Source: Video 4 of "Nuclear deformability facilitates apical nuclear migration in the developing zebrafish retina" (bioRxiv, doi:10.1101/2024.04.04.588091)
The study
The authors overexpress the nuclear envelope protein Lamin A, normally scarce in the early zebrafish retinal neuroepithelium, and test whether it affects nuclei and their behaviour, in the same cell or in neighbours.

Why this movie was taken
Control cells were transplanted at blastula stage into control or Lamin A-overexpressing hosts, so only the surroundings differ. Transplanted nuclei carry PCNA-GFP (grey), a cell cycle marker showing replication foci in S phase. Host nuclei carry H2B-RFP (cyan, control) or LMNA-mKate2 (magenta, Lamin A overexpression), switched on by heat shock at 22-23 hpf. A red dot marks the nucleus followed. Live light-sheet imaging at about 26-36 hpf, 1 frame per min; scale bar 10 µm. The film opens with a text card for control into control; the last frame is magenta, so the two conditions seem to run one after the other, each probably with its own clock (last reading 35 min). The similar Video S3 covers apical migration; the file's caption, Video 4, points to this one.

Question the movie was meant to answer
Does the host environment affect a control nucleus at the apical surface and its nuclear envelope breakdown, and if so how?

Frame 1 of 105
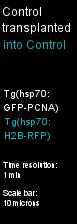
The retinal neuroepithelium of the early zebrafish is a crowded, pseudostratified sheet: each progenitor spans it from apical to basal surface, and its nucleus sits wherever there is room. From earlier work, nuclei drift through the tissue in G1 and S, then in G2 are actively driven to the apical surface by actomyosin. There the cell rounds up, Cdk1 activity disassembles lamins and pores, the nuclear envelope breaks down and the cell divides. These nuclei normally carry little Lamin A, so they are soft and should deform easily as they squeeze past one another.

The experiment changes only the neighbours. Stiffer, Lamin A-rich host nuclei might obstruct or push on a normal nucleus, altering its hold on the apical surface or the timing of envelope breakdown. PCNA-GFP should report this in the transplanted cell: replication foci mark S phase, their loss marks G2, and spread of the nuclear signal into the cytoplasm marks breakdown.

No cell is visible yet. The opening card announces the baseline, control cells in a control host whose chromatin carries H2B-RFP, so the followed nucleus's cell cycle stage and position remain unknown. This condition should show how apical arrival and breakdown proceed among normally soft neighbours.

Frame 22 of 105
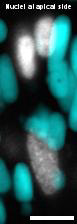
The transplanted control cells have integrated into the control neuroepithelium, and none of their nuclei shows envelope breakdown: PCNA-GFP is confined within three discrete nuclei. Most nuclei, donor and host, are elongated roughly along the same axis, presumably apicobasal, as expected when thin columnar cells press on them from the side. The apparently dark spaces are probably filled by cytoplasm and by cells with little or no label.

The donors differ in stage and depth. The most apical nucleus is smooth, without replication foci; the companion migration clip, which follows these same cells, last shows foci in it at least 23 min earlier, so it is in G2 and has just reached the apical side. Its bright neighbour is also smooth but cannot be staged. The largest nucleus, about 15 µm long, lies some 25 µm deeper and is finely speckled; in the companion clip it starts smooth and grows more speckled as it enlarges, which would fit entry into early S phase. Host H2B-RFP nuclei crowd its apical end, which tapers beside them, as a deformable nucleus might, although optical overlap could exaggerate the contact. No nucleus carries a marker.

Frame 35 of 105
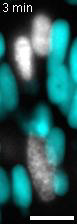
Over the first 3 min, the nuclei shift past one another while every donor envelope remains intact: PCNA-GFP stays nuclear in all three donors. The host nucleus beside the large, deep donor slides basally by about 2 µm along its flank, roughly twice the donor's own 1 µm shift, and its leading end travels about 3 µm. The donor narrows slightly where the host now lies but keeps its overall width and area, so a soft nucleus yielding locally to a moving neighbour is possible and a change in depth would look the same. The apical pair keeps its spacing and only slides lengthwise by about half a micrometre. These small movements are probably passive jostling rather than directed migration.

The apical G2 nucleus already has its leading end at the apical limit and advances no further, so it is the likeliest candidate for breakdown. It is still compact, smooth-edged and about 9 by 5 µm, and its cell has not visibly rounded. The large mottled donor is far too deep to be expected to divide next.

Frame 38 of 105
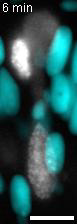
The apical donor cell beside the host nuclei enters mitosis: its nuclear envelope breaks down between 4 and 5 min. PCNA-GFP fills a compact, smooth-edged nucleus at 4 min, and one frame later it is dim and spread through the whole cell, as expected when a soluble nuclear protein escapes and is diluted. The released reporter outlines the cell body and a thin process running basally, so the apical surface lies at the broad end. That end is already about 8 µm across at 5 min and rounder, about 9 µm, by 6 min, against roughly 5 µm for the former nucleus, consistent with mitotic rounding, which in other cells is driven by the cortical actomyosin network together with osmotic swelling (PMC7423972).

The two nuclei flanking the cell move about 1 µm apart, and the host one tilts by roughly 10° and slips about 1.4 µm basally along the swelling end, so the rounding cell probably makes room by displacing soft neighbours. The large, deep donor stays intact and mottled.

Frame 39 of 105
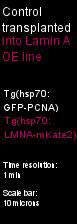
The control sequence ends about 2 min after the donor cell lost its nuclear envelope, so its metaphase and division are not shown, and no cell is visible on the card introducing the Lamin A-overexpressing host. The baseline is one nucleus that stayed apical for the few minutes filmed, then released its PCNA-GFP within a single 1-min frame as the cell began to round. In the companion migration clip of the same cells, this nucleus reaches its most apical position at the moment this clip begins, so 4-5 min is close to its full wait between arrival and breakdown, and about 28 min separate breakdown from the last sight of its replication foci.

The next donor nucleus should again be normal inside; only its neighbours carry LMNA-mKate2, which should incorporate into their lamina and, from work in other cells, stiffen them. If stiff neighbours yield less, they could deform the donor nucleus, push it basally or delay its breakdown. If entry into mitosis depends only on the cell's own Cdk1 clock, breakdown should proceed on schedule, perhaps away from the apical surface.

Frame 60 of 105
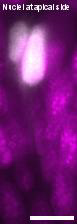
In the Lamin A-overexpressing host, two donor nuclei sit side by side at the apical end of the tissue with their envelopes intact: PCNA-GFP remains confined to each. The brighter one is about 13 µm long and 5 µm wide, smooth and without obvious replication foci, so G2 is plausible, though its near-saturated signal could hide foci. Neither cell has rounded up. LMNA-rich neighbours therefore have not kept these nuclei from being apical here, but the clip begins after arrival and says nothing about how hard the journey was.

Most visible host nuclei lie basal to the pair, with a fainter one flanking the brighter donor. They are still elongated, so extra Lamin A has not made them round. LMNA-mKate2 fills them as a mottled signal rather than a sharp rim, perhaps a nucleoplasmic pool or out-of-focus lamina. Its overlap with the brighter donor probably reflects a host nucleus at another depth or bleed-through, since donors should lack the transgene. Whether the hosts push on the donors cannot yet be judged from this first view.

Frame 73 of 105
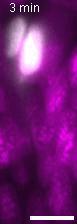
Both donor nuclei keep their envelopes intact and stay apical 3 min into the Lamin A-rich host, with PCNA-GFP still concentrated inside each. The control nucleus was also intact at this point, so there is no sign yet of early or late breakdown.

The brighter nucleus does change shape, mostly between 1 and 3 min: its basal end draws apically by about 2 µm while its apical end barely moves, shortening it from about 13 to 11 µm without obvious widening. Its PCNA-GFP signal intensifies, which could reflect compaction or rotation, or better focus. Actomyosin behind the nucleus, known to drive apical migration in G2, could push its basal end, but a tilt in depth would look similar. A faint tail of reporter basal to it probably marks cytoplasm in the cell's process rather than envelope rupture.

The fainter donor shifts about 1 µm apically and looks slimmer. The basal host nuclei shift only slightly, and none visibly drives into the pair, so obstruction or pushing by stiff neighbours remains unproven.

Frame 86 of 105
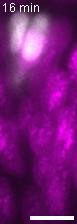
The brighter donor nucleus still holds its envelope at 16 min in the Lamin A-rich host, well past the 4-5 min of the control clip, as its dense PCNA-GFP keeps a clear boundary. This suggests delayed breakdown, though one nucleus per condition cannot exclude a donor that was simply earlier in G2.

The nucleus finishes settling at the apical side: its basal end advances about 3 µm apically, in steps near 4-7 min and again at 10-11 min, then holds still. Continued actomyosin pushing could do this, as could rotation in depth. Apical to its bright part, a dimmer cap becomes distinct by about 13-14 min and brightens to roughly two thirds of the body by 16 min. That is far brighter than the reporter in the basal process, so the cap is more likely the nucleus's own apical part lying at another depth, or a second donor nucleus, than cytoplasm. Counting it in, the nucleus is about 10 µm long and reaches about as far apically as its neighbour, so it is not held short of the surface.

A faint, beaded reporter tail in a basal process becomes clearer from 7 min, without any matching collapse of the nuclear signal, so it does not mark breakdown. A broad, faint host signal now lies beside the cap, so crowding is possible, but no pushing is visible.

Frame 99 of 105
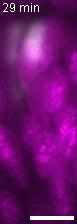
The brighter donor nucleus in the Lamin A-rich host still shows no envelope breakdown at 29 min: its PCNA-GFP stays concentrated in a narrow body with a clear edge, and the cell has not rounded. Its signal falls gradually to about two thirds, unlike the control's release within one frame. The fainter donor fades to about a third over the same time, too unequal for bleaching alone, so it has probably drifted out of focus. The delay relative to the control grows, though I cannot exclude a donor that was simply earlier in G2.

The apical cap reaches the same brightness as the rest by 18-19 min and merges into one elongated outline, so it was most likely part of this nucleus turning into view rather than cytoplasm. The nucleus stays about 10-11 µm long until 20-23 min, with a passing pear shape, then shortens to 8-9 µm by 27-29 min as its apical end draws back about 1.5 µm while its basal end barely moves. Its outline dents briefly, on the side of the other donor at 19-20 min and on the side of the diffuse host signal at 28 min. Neighbours pressing on a soft nucleus could do this, but in cultured cells nuclei approaching breakdown also form inward dents of their own (PMC10338514), and no push is visible.

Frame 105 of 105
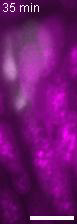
The donor cell in the Lamin A-rich host loses its nuclear envelope at last. Its PCNA-GFP is compact until 32 min; at 33 min the nucleus dims and widens while reporter rises in the basal process, and by 34 min no nucleus remains, only an even, dim signal filling a broad cell body that tapers basally. The reporter summed over body and process hardly changes, so it has spread through the cell rather than left focus. The body is about 8 µm across against 4-5 µm for the former nucleus, and its apical end is bluntly rounded, so rounding has begun although the cell is still pear-shaped at 35 min. LMNA-mKate2 overlapping the body comes from host cells at another depth.

This repeats the control's release, so Cdk1-driven disassembly probably proceeds normally at the apical side once triggered, but at 32-34 min instead of 4-5. The surroundings may have delayed mitotic entry, perhaps by confinement; one cell per condition cannot establish the mechanism.

The fainter donor nucleus brightens again and moves basally as a whole, both ends by about 3 µm, while the deeper hosts barely move. The shift begins before breakdown, so rounding alone cannot explain it, though rounding next door may add to it. A faint swelling in the basal process brightens sharply at 33 min, as reporter is released; it is probably part of the dividing cell's process filling up, but another cell's process coming into focus is possible.

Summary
Retinal progenitors span a crowded epithelium and, as known from earlier work, bring their G2 nuclei to the apical surface before dividing. In the control host, PCNA-GFP stayed inside a G2 donor nucleus that had just arrived apically until 4 min, then spread through the cell by 5 min as the nuclear envelope broke down. By 6 min the apical cell body was rounding to about 9 µm while the flanking nuclei moved apart.

In the Lamin A-overexpressing host, two donor nuclei were already apical. The brighter one shortened from about 13 to 11 µm by 3 min and to about 10 µm by 11 min as its basal end advanced, then stayed apical with its envelope intact. It shortened again to 8-9 µm by 27-29 min and was briefly dented. Its reporter remained nuclear until 32 min and filled the whole cell, including its basal process, by 34 min with the total almost unchanged, which marks breakdown. The cell body widened to about 8 µm, so rounding had begun but was not complete. Normal mitotic entry therefore seems possible among Lamin A-rich neighbours, but later after the clip began. Stiffer neighbours may restrict or deform the donor, though neither stiffness nor force was measured.

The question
Yes for timing, in one cell per condition. The Lamin A-rich host appears to delay the control nucleus's envelope breakdown: 32-34 min into the clip, against 4-5 min in the control host. Frames 35 and 38 bracket the control event; frames 86 and 99 show prolonged nuclear retention, and frame 105 follows the late breakdown. Both clips are labelled as starting with the nuclei at the apical side, and the companion migration clip of the same control cells confirms arrival at time zero there; no such record of arrival was found for the Lamin A clip. The donor nucleus waits apically and is not displaced from the surface. The authors' text for Video S5 gives the same direction for rounding after arrival (5.75 ± 6.29 min in control, 27 ± 6.93 min in Lamin A hosts). The companion Lamin A clip adds a caution: one donor broke down within about 30 min of its last replication foci, similar to the control's 28 min, so total G2 need not always lengthen. With no marker dot visible and the donor's own cell cycle age in the Lamin A clip unknown, the movie cannot establish how the host causes the delay.

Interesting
1. The donor nucleus shortens and is transiently dented while waiting apically (frames 60-99). Its own actomyosin, condensing chromatin or neighbours' movements could deform it. I am moderately sure of the changing outline, less of the cause, since rotation could mimic it. 3D segmentation with a donor envelope marker, plus donor-only myosin inhibition, would test this.

2. The fainter donor nucleus moves about 3 µm basally late in the clip, beginning before its neighbour's breakdown. It might be displaced by crowding or have left mitosis-directed migration because it is not in G2. My confidence is low to moderate, given its depth changes. Tracking 3D position, cell cycle stage and neighbour contacts would distinguish these.

3. A PCNA-GFP swelling basal to the late donor is faint from about 24 min and brightens sharply at 33 min, as the envelope opens (frame 105 shows it afterwards). The timing suggests a swelling in the dividing cell's basal process that fills with released reporter, but it is brighter than the cell body and could be part of another cell. Mosaic membrane labelling and tracking through division would show its owner and whether one daughter inherits it.

